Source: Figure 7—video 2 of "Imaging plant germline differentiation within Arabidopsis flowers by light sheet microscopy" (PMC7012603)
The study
The authors develop light sheet microscopy for live imaging of germ cells inside Arabidopsis floral buds. Buds are detached, sepals removed to expose the anthers, and the flower embedded in agarose medium in a capillary. Male germ cells (pollen mother cells, PMCs) lie inside the anther loculi; the innermost layer of the loculus wall is the tapetum.

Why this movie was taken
It is an example of using live imaging to study a mutant. The plant is smg7-1, lacking normal function of the nonsense-mediated RNA decay factor SMG7, whose meiosis had previously been studied in fixed cells. A wild-type movie is the comparison. Single panel, greyscale: HTA10:RFP (tagged histone H2A) labels chromatin in nuclei throughout the flower, including PMCs. Recording covers meiosis II. The printed clock runs from 0 to 250 min; about 51 distinct frames suggest 5 min steps, as in the Figure 7 legend, although the video caption says 2 min. Scale bar 10 µm.

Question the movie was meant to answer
How do the chromosomes of smg7-1 PMCs behave over time during the second meiotic division?

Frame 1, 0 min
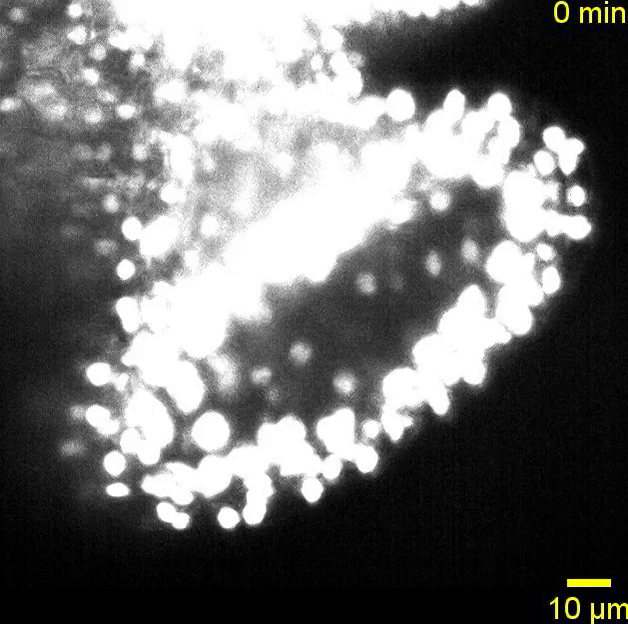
The movie looks into an anther loculus, a chamber where pollen mother cells (PMCs) undergo meiosis inside a nourishing wall. HTA10:RFP marks chromatin: the crowded, saturated nuclei of the wall, including the tapetum, enclose a dark interior where PMC chromatin appears as a few much fainter bodies. The display is set to reveal these weak signals, so wall brightness cannot be read as DNA content.

In Arabidopsis, meiosis I leaves two chromosome groups sharing one cytoplasm, without a wall between them. Two spindles then separate sister chromatids in meiosis II, four haploid nuclei form, and cytokinesis partitions them together. Leaving meiosis requires cyclin-dependent kinase activity to fall, so spindles disassemble and chromosomes decondense. Fixed-cell work showed that smg7 mutants fail at this exit, stalling in an anaphase II-like state (PMC6232500). Live imaging can ask what those chromosomes actually do over time.

At the start, PMC chromatin forms smooth bodies mostly 4–6 µm across, some rounded and some slightly elongated, well spaced within the loculus. Given the recording window, these are probably chromosome groups between the divisions or entering meiosis II. Cell borders are unlabelled and one optical section may miss partner groups, so I cannot pair them confidently or assign an exact stage. No segregation can be judged yet.

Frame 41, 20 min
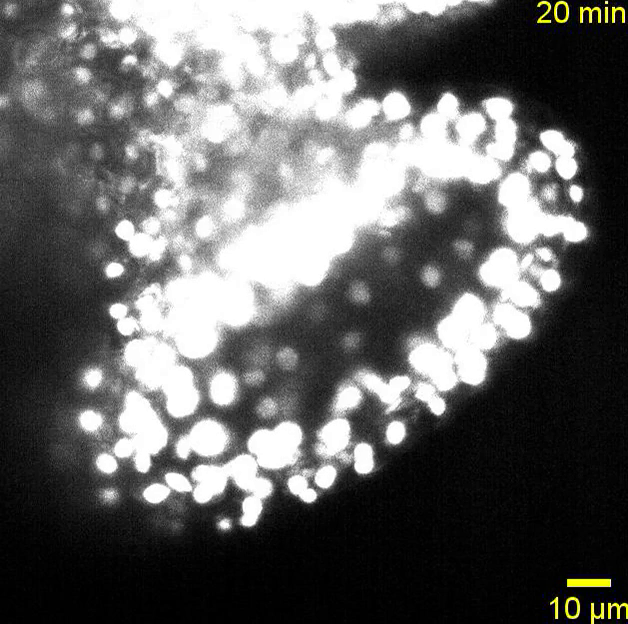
The PMCs have not visibly begun separating sister chromatids. The chromatin bodies that can be followed through the middle of the loculus stay single and keep roughly their spacing, and none forms a flat plate or splits into two parting groups. Some look rounder and more even than at the start, including one that was elongated. That would suit chromosome groups held in nuclei in interkinesis or prophase II, before spindles align them, but this is a guess because neither nuclear envelope nor spindle is labelled.

The optical section is also drifting through the anther: wall nuclei alter together, faint bodies enter and leave the loculus, and two bodies at its edge brighten toward wall levels. Those two were probably tapetal nuclei slightly out of focus at the start, so some of the faint bodies I assigned to PMCs may not have been PMC chromatin. The newly visible bodies therefore cannot be counted as division products.

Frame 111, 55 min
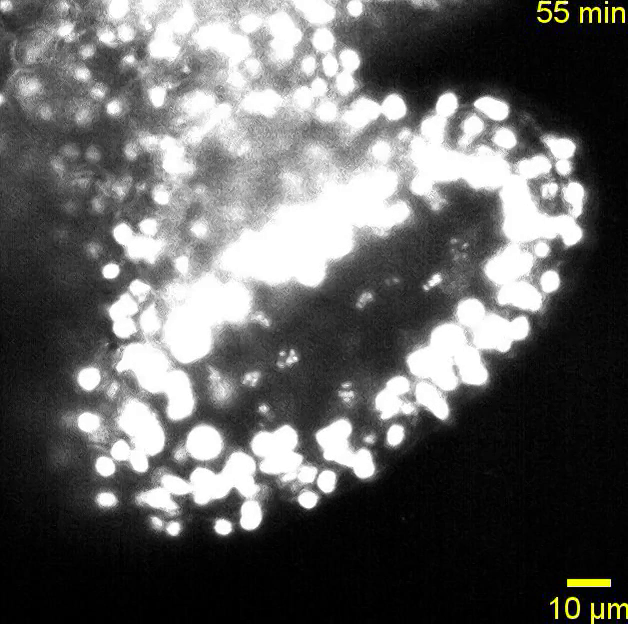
The PMCs have entered meiosis II almost in unison, and their chromosomes are probably aligning on metaphase II spindles with sister chromatids still together. The followed bodies are still smooth and round at 25 min, turn grainy within a rounded outline at 30 min, and contract by 35 min from about 5 to 3 µm, into small, bright clumps, some bar-like. This supports the earlier guess of interkinesis or prophase II: chromosomes condensed, then apparently gathered on spindles as the nuclei broke down. Such synchrony fits a shared cell-cycle signal across the loculus, and wall nuclei hardly change meanwhile, so focal drift cannot explain it.

From 40 min the clumps open into clusters of discrete HTA10:RFP-labelled dots about 4–5 µm across; one cluster resolves into five or six dots at 45–50 min. Each group should hold five chromosomes, so the dots are probably whole condensed chromosomes seen from different angles. Through 55 min the clusters stay in place and no new groups appear between them, so segregation has not happened, although two rough rows of dots in some clusters could be the first parting of sisters. The wild-type movie of this study shows similar clusters for roughly 25 min before anaphase II, so the mutant is not visibly abnormal yet.

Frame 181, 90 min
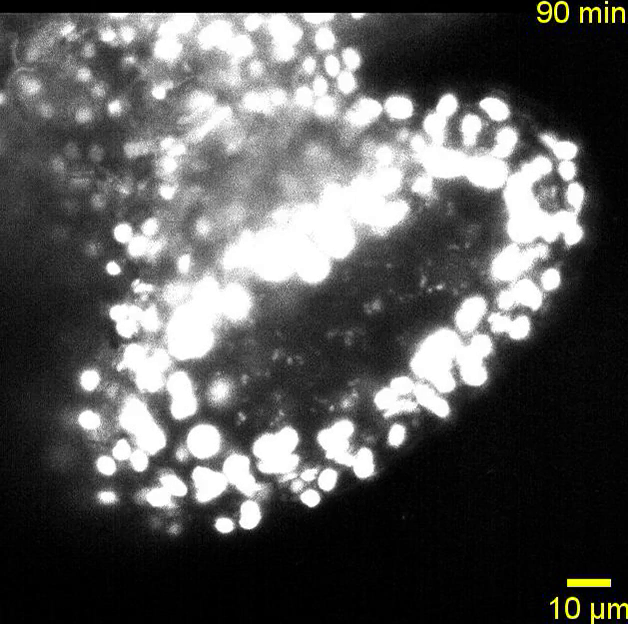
The PMCs now separate their sister chromatids, but the products do not settle into four round, smooth nuclei. At 60 min the chromosomes still sit in compact clusters, one of them drawn out into two parallel rows. By 65 min smaller, fainter and more numerous groups lie farther apart across the loculus, as expected if each cluster divided its chromatin. Wall nuclei stay in place over these 5 min, so this is anaphase II, again nearly in unison, rather than a jump in focus.

At 70–75 min many groups are small, tight clumps, probably chromatids drawn toward spindle poles. They then loosen, and by 85–90 min many have become scattered specks, some in short rows. Decondensing nuclei should instead become smooth, rounded bodies; in the wild-type movie of this study they do so about 15–20 min after anaphase II. At 25–30 min after it, these chromatids are still condensed and more dispersed, which supports the failed exit known from fixed smg7 cells. Persistent CDK activity may let spindles keep pulling on unpaired chromatids, though neither is labelled.

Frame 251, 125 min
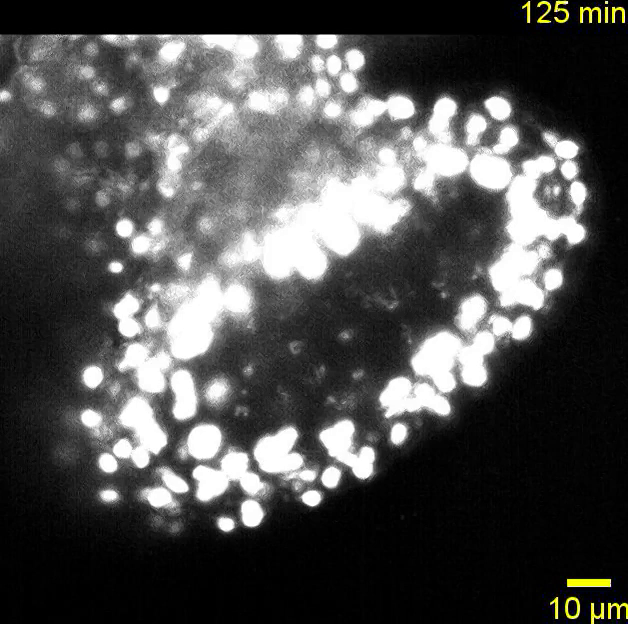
The PMCs still do not leave meiosis II: their chromatids stay condensed and keep moving, though they lie less scattered than at 90 min. Chromatin remains in separate specks and short rows through about 105 min. Some specks then join neighbours, so about a third fewer separate dots are seen by 110–125 min. This is only a partial regathering, because the HTA10:RFP pattern stays almost as grainy as before and shifts at every 5 min step. It does not approach the smooth, even bodies seen before 25 min.

A few groups look hollow or curved, with chromatin around a dark centre: one in the middle of the loculus at 115 min, which is an irregular cluster again by 120 min, and others about 2–3 µm across at 125 min. These could be chromatin at the rim of a nucleus starting to re-form, but short-lived circles of chromatids would look the same, and the nuclear envelope is unlabelled. The simpler reading is a prolonged anaphase II-like state. CDK activity probably remains high enough to keep chromosomes condensed, and spindles may still be moving them, though neither is reported here. Wall nuclei hardly change over these minutes, so focus does not explain the rearrangement.

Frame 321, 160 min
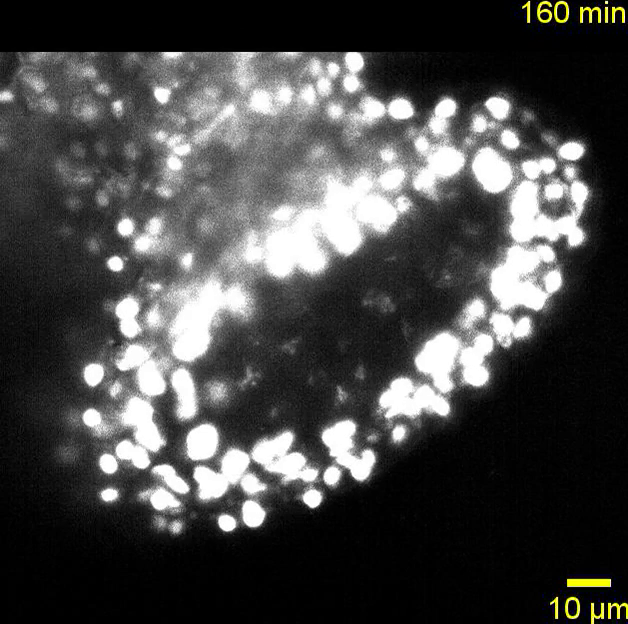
The PMCs do not build haploid nuclei; instead they slowly gather their chromatids into irregular clusters that remain condensed. The small hollow bodies of 125 min do not grow into smooth round nuclei: one is a hollow oval at 130 min, and by 135 min a chain of dots runs through the same place. From 130 to 140 min HTA10:RFP still marks mostly dots and short rows. By 145–160 min several groups are irregular or branched clusters about 4–7 µm across, some hazy and others still grainy, and separate groups are only about half as numerous as at 90 min. One group in the middle of the loculus changes from a row to an arc, then draws together, without becoming a sealed-looking nucleus.

The rings were therefore probably chance or passing arrangements of chromatids. CDK activity probably falls too little or too unevenly for exit. In the weaker smg7-6 allele, PMCs reassemble spindles up to four times after meiosis II (PMC8509889); spindles could regroup chromatids this way here, but they are unlabelled. Groups may also move above or below the section, so fewer visible groups need not mean that groups fused.

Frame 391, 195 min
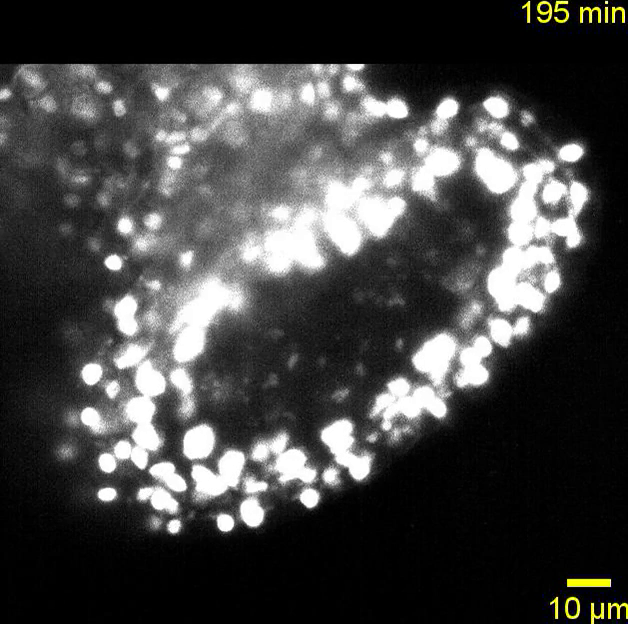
The PMCs open their irregular clusters and then redistribute the chromatids in what looks like an irregular second segregation. Clusters are still recognisable at 165–170 min. From about 175 min several break into grains; at 185 min one beside the lower wall shows about five separate dots, much as clusters did before anaphase II. Between 185 and 190 min the pattern changes more than at neighbouring steps, and compact bars and small bodies appear in parts of the loculus that had looked nearly empty. By 195 min HTA10:RFP marks more numerous, well-spaced bodies mostly 2–3 µm across, which move less than the chromatids did earlier. The group in the middle of the loculus lags, stretching from one hazy clump into a faint, broken row.

The chromatin has thus been scattered, regathered and divided into more groups again, although this second redistribution is weaker than the first and does not resolve cleanly into pairs. That pattern suits spindles that re-form around unpaired chromatids while CDK activity stays too high for exit, but neither is labelled. Wall nuclei shift slightly at the same step, so some bodies may have entered the section rather than formed. The large hazy body beside the distal wall is probably tapetal.

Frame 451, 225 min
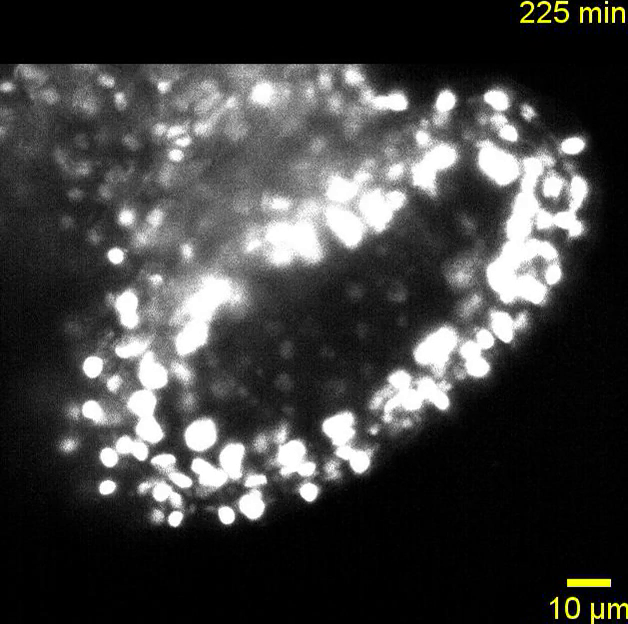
The PMCs now appear to leave meiosis, late: their chromatin loosens into small rounded bodies, as if nuclei were re-forming. Last movements come first. The stretched row in the middle of the loculus resolves into two clumps by 200 min, which lie about 8 µm apart and round up by 215 min, so chromatids of this group parted before settling. Short bars persist elsewhere through about 205 min. From 205–210 min the bars lose their sharp edges, and by 220–225 min HTA10:RFP marks soft, fairly even bodies mostly 2.5–4.5 µm across, well spaced through the loculus. Fading or defocus could blur bars, but wall nuclei keep their sharpness while followed bodies broaden from about 2.5 to 3.5 µm.

CDK activity has probably fallen far enough for spindles to disassemble and nuclear envelopes to form, though none of these is labelled. Exit therefore seems delayed rather than absent: rounding comes about 150 min after anaphase II, against about 15–20 min in the wild-type movie of this study. The bars at 195 min were probably groups gathered by a second, irregular segregation. The bodies' unequal sizes could mean unequal chromatid shares, but one section cannot show this. Whether these nuclei last is still open.

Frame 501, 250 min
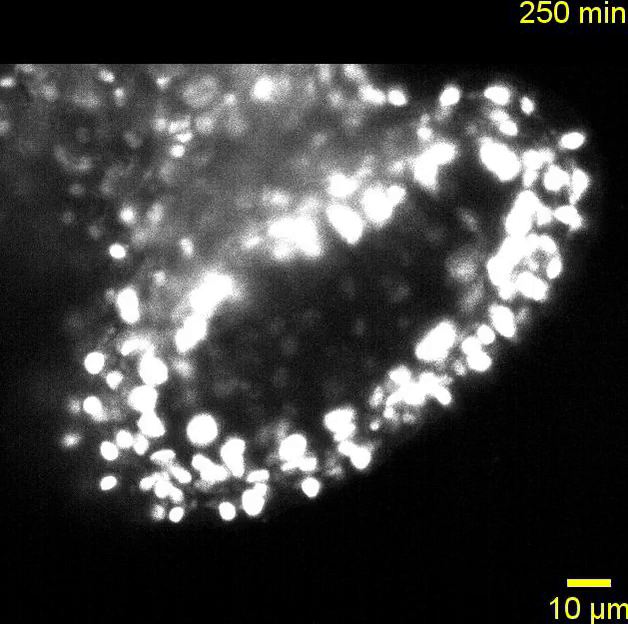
The PMCs keep the small, rounded chromatin bodies they formed around 215–220 min, so this exit from meiosis lasts for at least 30 min. Through 250 min the bodies in the middle of the loculus stay soft-edged, mostly 2.5–5 µm across, and followed ones move only about 1 µm in 20 min; none returns to bars, rows or specks. Chromatids still pulled by spindles should have shifted by now, as they did at every step before 190 min, so spindles have probably been dismantled and nuclear envelopes re-formed, though neither is labelled.

Some bodies become fainter and slightly broader, which fits chromatin decondensing as CDK activity stays low, but others hold or gain signal and bleaching would also dim them. Overall, smg7-1 PMCs seem not to arrest permanently in anaphase II: their chromatids disperse, regroup and are redistributed again before settling. Whether each nucleus received a full haploid set, whether cytokinesis follows, and whether another cycle would begin later cannot be judged here. In smg7-6, up to four extra spindle cycles occur and chromatin ends up unequally shared (PMC8509889), so this calm need not be final.

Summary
In an anther loculus, pollen mother cells (PMCs) develop inside a nourishing wall. Meiosis II separates sister chromatids, and a fall in CDK activity then normally lets spindles disassemble and four haploid nuclei form. Here HTA10:RFP reports only chromatin.

The smg7-1 PMCs start with single, smooth chromatin bodies about 5 µm across. They condense almost together at 30–35 min and hold clusters of separate chromosomes, probably at metaphase II, until 60 min. Anaphase II follows by 65 min, nearly in unison. The products form tight clumps at 70–75 min but scatter into specks by 85–90 min. Specks partly regather by 110–125 min, with a few passing ring shapes, but stay condensed and mobile. Irregular clusters at 145–170 min open into grains, and by 190–195 min more numerous compact bodies appear, as in an irregular second segregation. From about 215 min to the end, PMCs hold small, soft, rounded bodies, probably re-formed nuclei. SMG7 has been proposed to help lower CDK activity at the end of meiosis (PMC8509889); persistent or fluctuating CDK activity probably drives the extra movements.

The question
After separating by 65 min, chromatids in smg7-1 PMCs do not settle directly into nuclei. They scatter (80–105 min), partly regather (110–140 min), cluster irregularly (145–170 min), redistribute (175–200 min) and finally round up (215–250 min). The anaphase II-like arrest seen in fixed cells therefore includes moving chromatids, with exit delayed rather than absent here.

In this study's wild-type movie, PMCs stay condensed in meiosis II for about 27 min before anaphase and form smooth bodies about 15–20 min after it. The smg7-1 PMCs reach anaphase on a similar schedule, about 30 min, but need about 150 min to round up, so the delay lies in exit. The movie answers the question partly. One optical section cannot follow every chromatid, spindles are unlabelled, and each genotype is judged here from very few loculi. One middle group visibly splits in two by 200 min, but a complete second segregation is not proven.

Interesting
1. PMCs change together at condensation (30–35 min), anaphase II (60–65 min) and final rounding (205–215 min), even though individual chromatids move irregularly between. A loculus-wide signal or shared cytoplasm may still time the cycle when exit fails. Confidence is moderate for the pattern, low for the cause. Test: track whole loculi in 3D, and block the cytoplasmic channels between PMCs.

2. The two redistributions are about 125 min apart (65 and 190 min), with no smooth interval between them. In another smg7-1 loculus of this study (Figure 7—video 3), chromatin briefly forms soft, rounded bodies at about 160–170 min before scattering at 185–200 min. CDK activity may dip to different depths in different loculi. Confidence is low, from two loculi. Test: image chromatin with tubulin, a nuclear envelope marker and a CDK sensor, and lower CDK activity.

3. The final bodies differ in size (about 2.5–5 µm). Unpaired chromatids may have been shared unequally, giving aneuploid nuclei and poor pollen; smg7-6 PMCs do share chromatin unequally and form polyads (PMC8509889). Confidence is low here, because focus alters apparent size. Test: count centromeres per nucleus with labelled CENH3, then follow cytokinesis and pollen viability.

